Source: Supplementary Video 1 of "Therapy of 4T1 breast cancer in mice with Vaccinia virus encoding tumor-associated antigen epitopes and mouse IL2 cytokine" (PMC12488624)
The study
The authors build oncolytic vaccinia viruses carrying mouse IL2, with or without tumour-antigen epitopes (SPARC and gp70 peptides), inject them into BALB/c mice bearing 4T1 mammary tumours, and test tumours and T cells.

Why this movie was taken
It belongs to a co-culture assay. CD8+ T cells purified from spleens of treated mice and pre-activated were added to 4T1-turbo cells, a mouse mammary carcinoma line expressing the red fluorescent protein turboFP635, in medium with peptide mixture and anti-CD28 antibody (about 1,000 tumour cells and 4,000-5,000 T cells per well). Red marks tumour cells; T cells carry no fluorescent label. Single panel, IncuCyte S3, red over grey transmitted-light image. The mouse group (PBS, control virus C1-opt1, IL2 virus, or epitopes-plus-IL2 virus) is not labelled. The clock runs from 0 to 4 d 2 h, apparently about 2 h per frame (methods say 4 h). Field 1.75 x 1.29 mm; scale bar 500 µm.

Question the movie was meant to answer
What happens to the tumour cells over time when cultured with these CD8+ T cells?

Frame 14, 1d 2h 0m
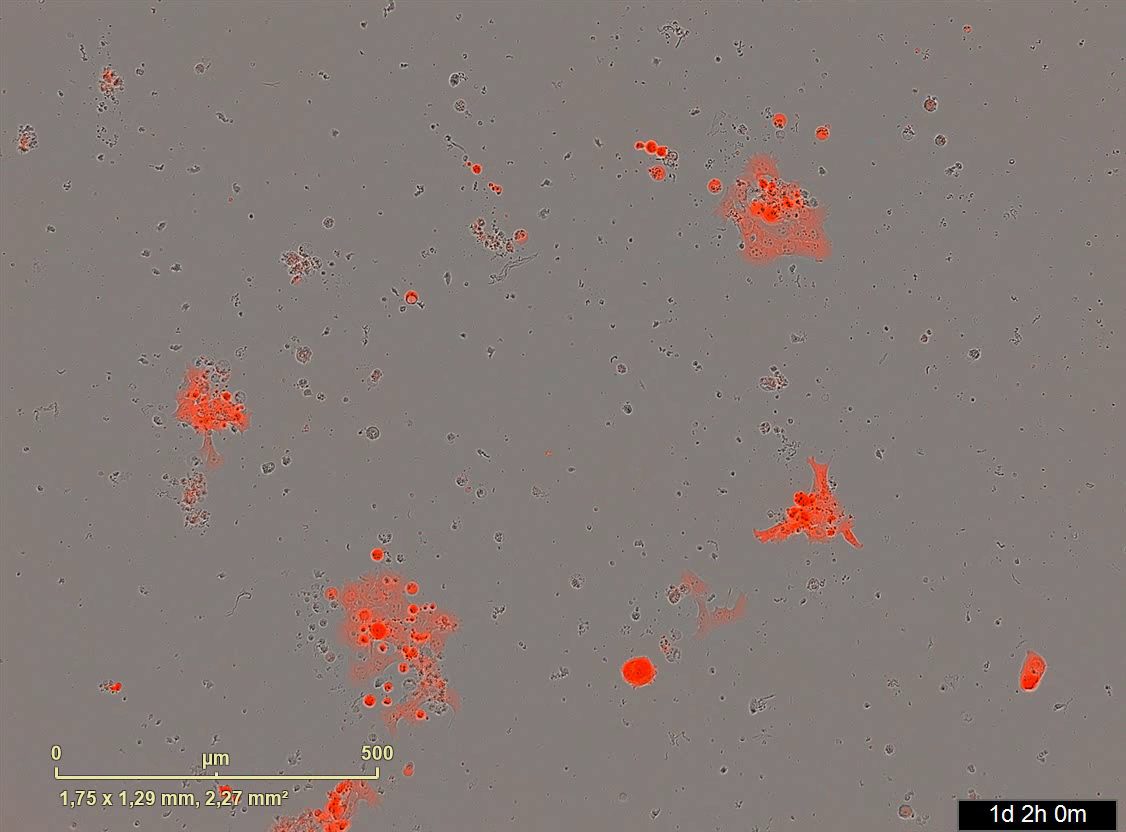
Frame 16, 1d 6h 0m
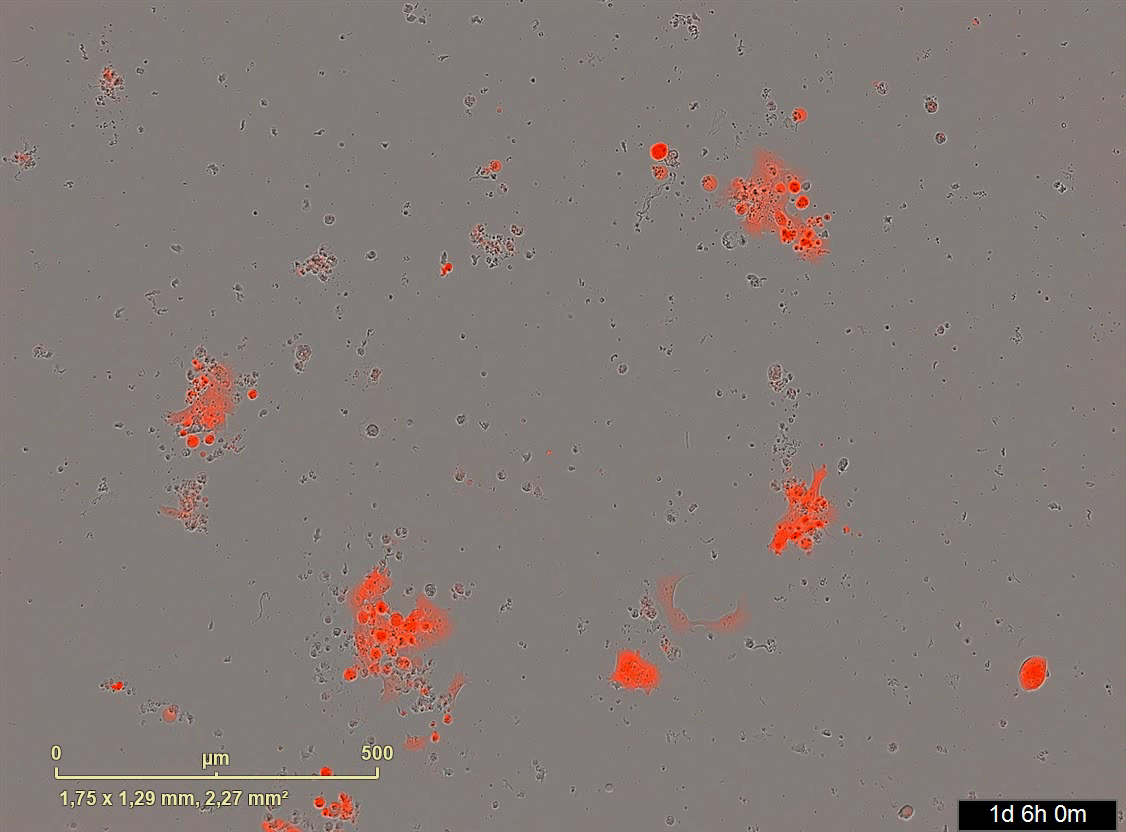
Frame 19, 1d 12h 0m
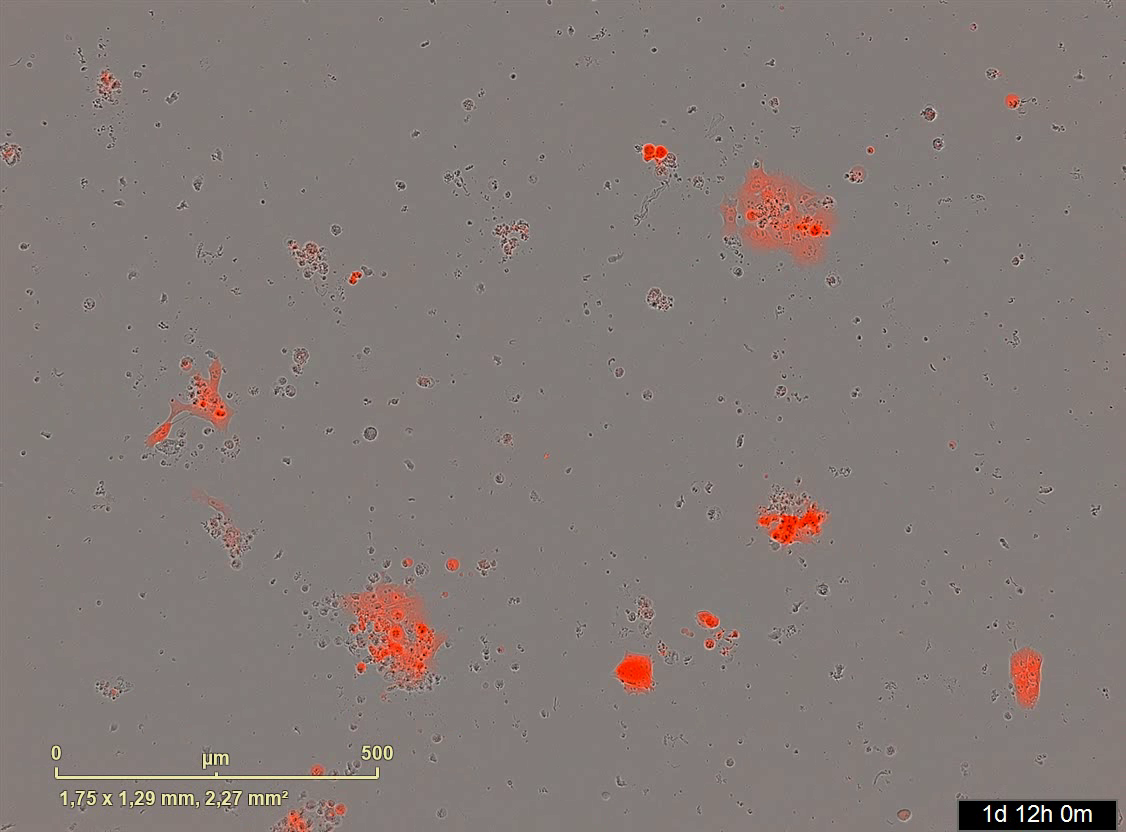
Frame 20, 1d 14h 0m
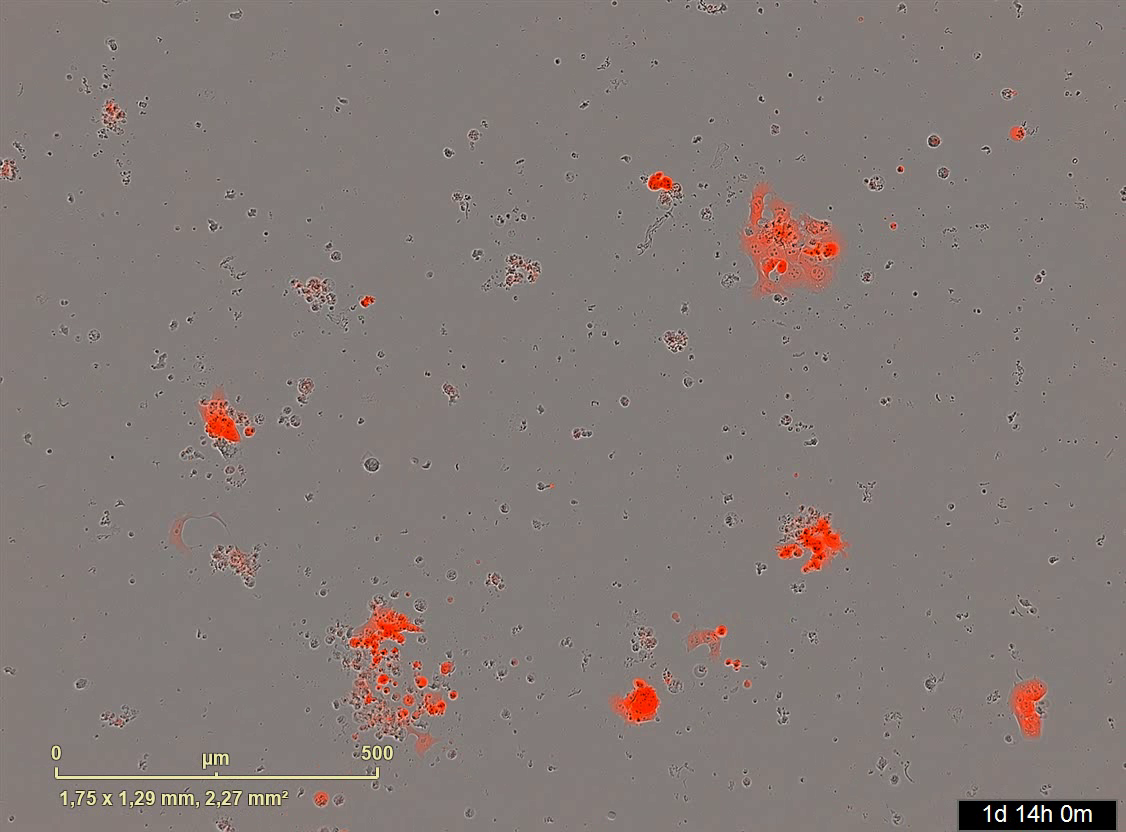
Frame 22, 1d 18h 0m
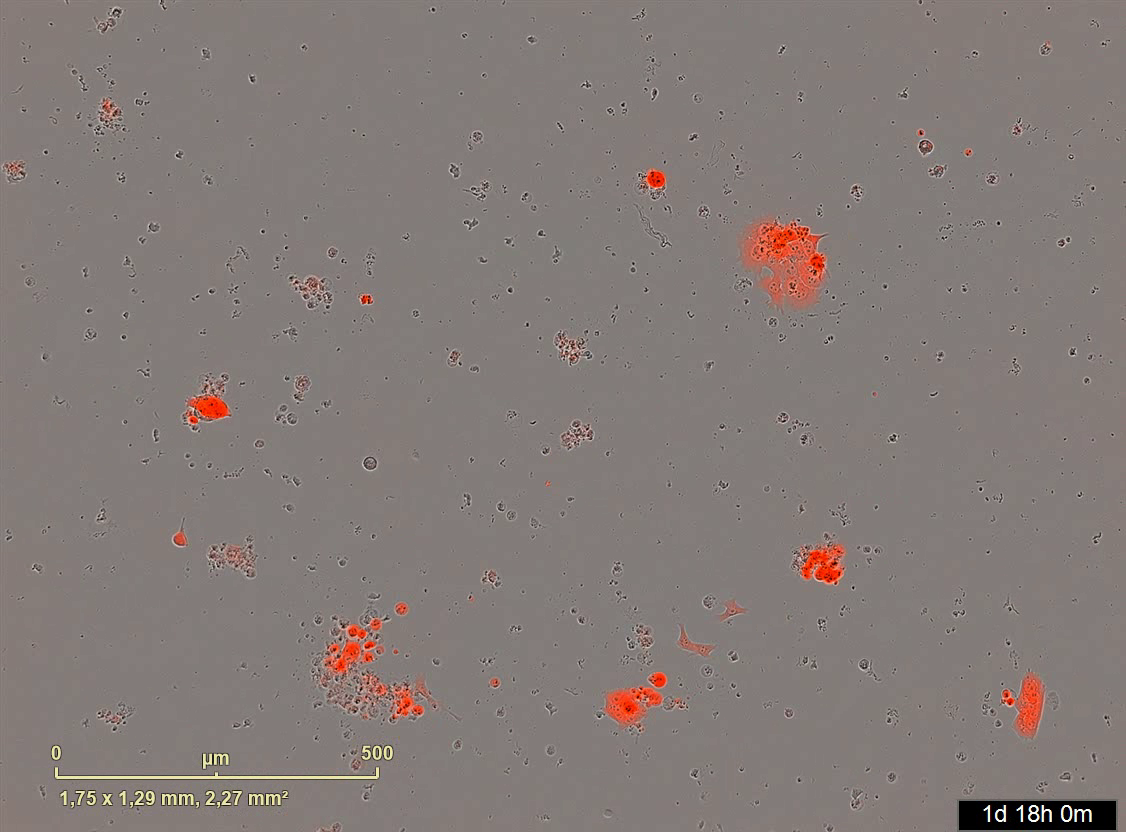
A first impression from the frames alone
The field jumps in the same 2 h step in which the biggest island collapses. Seen: between 1 d 12 h and 1 d 14 h, objects fixed to the plate move together toward the lower edge by about 40-50 µm (my estimate from the contact sheets). The offset persists for the top-left remnant to the end, and I see no comparable jump elsewhere in the sampled frames. In that same step the biggest island falls from a closed sheet into separate balls and the left-hand island withdraws its spindles. Inference: the plate may have been handled, knocked or repositioned, so mechanical shock, cooling or medium exchange could have detached cells already weakened by T cells. The notes treat this collapse as biological and do not mention the jump. Some islands (upper, right-edge, lower-central) survived the step, so a disturbance alone is not sufficient.

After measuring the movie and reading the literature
Plate or instrument jump, probably not the killer
At 38 hours the picture in one well shifts by about 47 micrometres while all four plotted test groups brighten by about a quarter, which points to a plate or instrument event; one of six tumour islands breaks up in that step, but it was already half gone and four of the six barely shrank, so the event is probably not the main cause, though it may have been a trigger.

What cannot be tested comes first: no movie of a PBS, control-virus or T-cell-free well exists here, nor an instrument log. The cause of the jump, and any rounding in neighbouring wells at 38 h, stay open.

The movie shows tumour islands being lost in the presence of T cells from epitopes-plus-IL2 mice; it matches Fig. 4E by eye. The first reader saw the field jump between 36 and 38 h as the biggest island breaks up.

The jump is real. Unlabelled texture moves about 47 µm down and 8 µm right, the largest of 49 steps and without measurable rotation. Direct registration confirms it for about 20 h; beyond that only summed steps do. It is not unique: a half-sized shift at 12 h partly reverses, and there the brightening begins a scan earlier.

The event probably reaches beyond this well. Fig. 4A steps up at about 1.58 days in 4 of 4 groups by a similar factor, about 23-28% by eye. The green experiment spikes at 38 and 42 h in 4 of 4 groups; in its movie I measure +25% at 38 h, but only a 3.6 px shift. Fig. S5 shows shared steps in other runs without T cells. The passages read do not explain them. Reseating, cooling, refocusing or a reset would all fit.

The causal inference is weaker. The biggest island had lost half its red area before the jump. Its 16% loss in the step ranks 9 of 29, and 2 of 6 islands losing over 15% is matched or exceeded in nine other steps. After gain correction, 4 of 6 islands lost no more than about 8%. PBS and control-virus group curves kept rising. Round green cells did not increase durably, though that is another cell line.

Several measurements point the other way. The biggest island's fragmentation is its sharpest of 29 steps, from 5 pieces to 13. The left island has its largest single-step loss there. Gain-corrected, the two lost 29 and 30%. After the 12 h event the biggest island contracted by 16% and partly recovered. Persisting specks fell from 35 to 26%. A trigger effect on cells already weakened by T cells therefore remains possible, at about 30%; additive T-cell damage makes it plausible (PMC8410835). I put main cause at about 10%.

Practical consequence: intensities should not be compared across 38 h without correction. The shared factor leaves the order of the groups unchanged in Fig. 4A. Per-well images at 36 and 38 h would decide the rest.

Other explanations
1. Disturbance as main cause of the collapse (about 10%). For: sharpest fragmentation of 29 steps, 2 of 6 islands lose area, spindles withdrawn. Against: 50% lost beforehand, 4 of 6 islands hold, control-group curves keep rising, no durable rounding in Video 2 (different cell line, so weak).
2. Minor trigger on cells already weakened by T cells (about 30%). For: as above, plus contraction at frame 8 after the first event. Against: pieces partly rejoin, similar losses in nine other steps. Only 1 or 2 islands; cannot be separated from coincidence here.
3. Stage/instrument repositioning with the plate untouched (about 30% as the form of the event). For: small offsets occur in both movies, some without brightness change; brightness and shift are not tightly locked; Fig. S5 shows recurrent common steps in other runs. Against: largest shift of all, kept for at least 20 h by direct registration.
4. Medium exchange (about 7%). Against: specks persist well above chance, Methods mention none; the dip from 35 to 26% keeps it possible.
5. Brightness/focus alone makes the pieces look separate (below 5%): fragmentation holds at three thresholds and shapes differ.
6. Growth makes the Fig. 4A step (below 3%): similar factor in rising and falling groups within one scan.

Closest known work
PMC12488624 (source, opened): already plots the brightness signature (Figs 4A, 5A) without comment. Left as new: the 47 um field shift in the same scan and its comparison with island break-up; this is a data-quality note.
PMC8410835 (Weigelin 2021, opened): T-cell damage adds up over serial hits before tumour cell death. Same: gradual weakening, then loss. Differs: no plate disturbance, other cells.
PMC10165398 (opened): partial loss of adhesion triggers active rounding in about 15 min. Differs: enzymatic detachment of HeLa cells.
PMC4506581 (search hit, not opened).
Searches on handling or temperature artefacts gave no direct match; that cooling brightens fluorescent proteins is general knowledge, not tested here.

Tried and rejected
Phase-correlation option failed, replaced. Rotation on reseating: none found. Complete flush: not supported. Threshold artefact in fragmentation: rejected at three thresholds. Direct registration 19->50, 20->50 and 1->50: unreliable. Durable rounding in Video 2: not found. My first draft said the left island lost 21 and 24% in the two preceding steps; correct values are 7% (frame 18) and 21% (frame 19). A fair gain-corrected null was not obtained: applying the correction to every step overcorrects those without a gain; it gives -29% for the biggest island at frame 20, against -27% at frame 15 and -36 to -37% at frames 22-24 (-22% at frame 21).

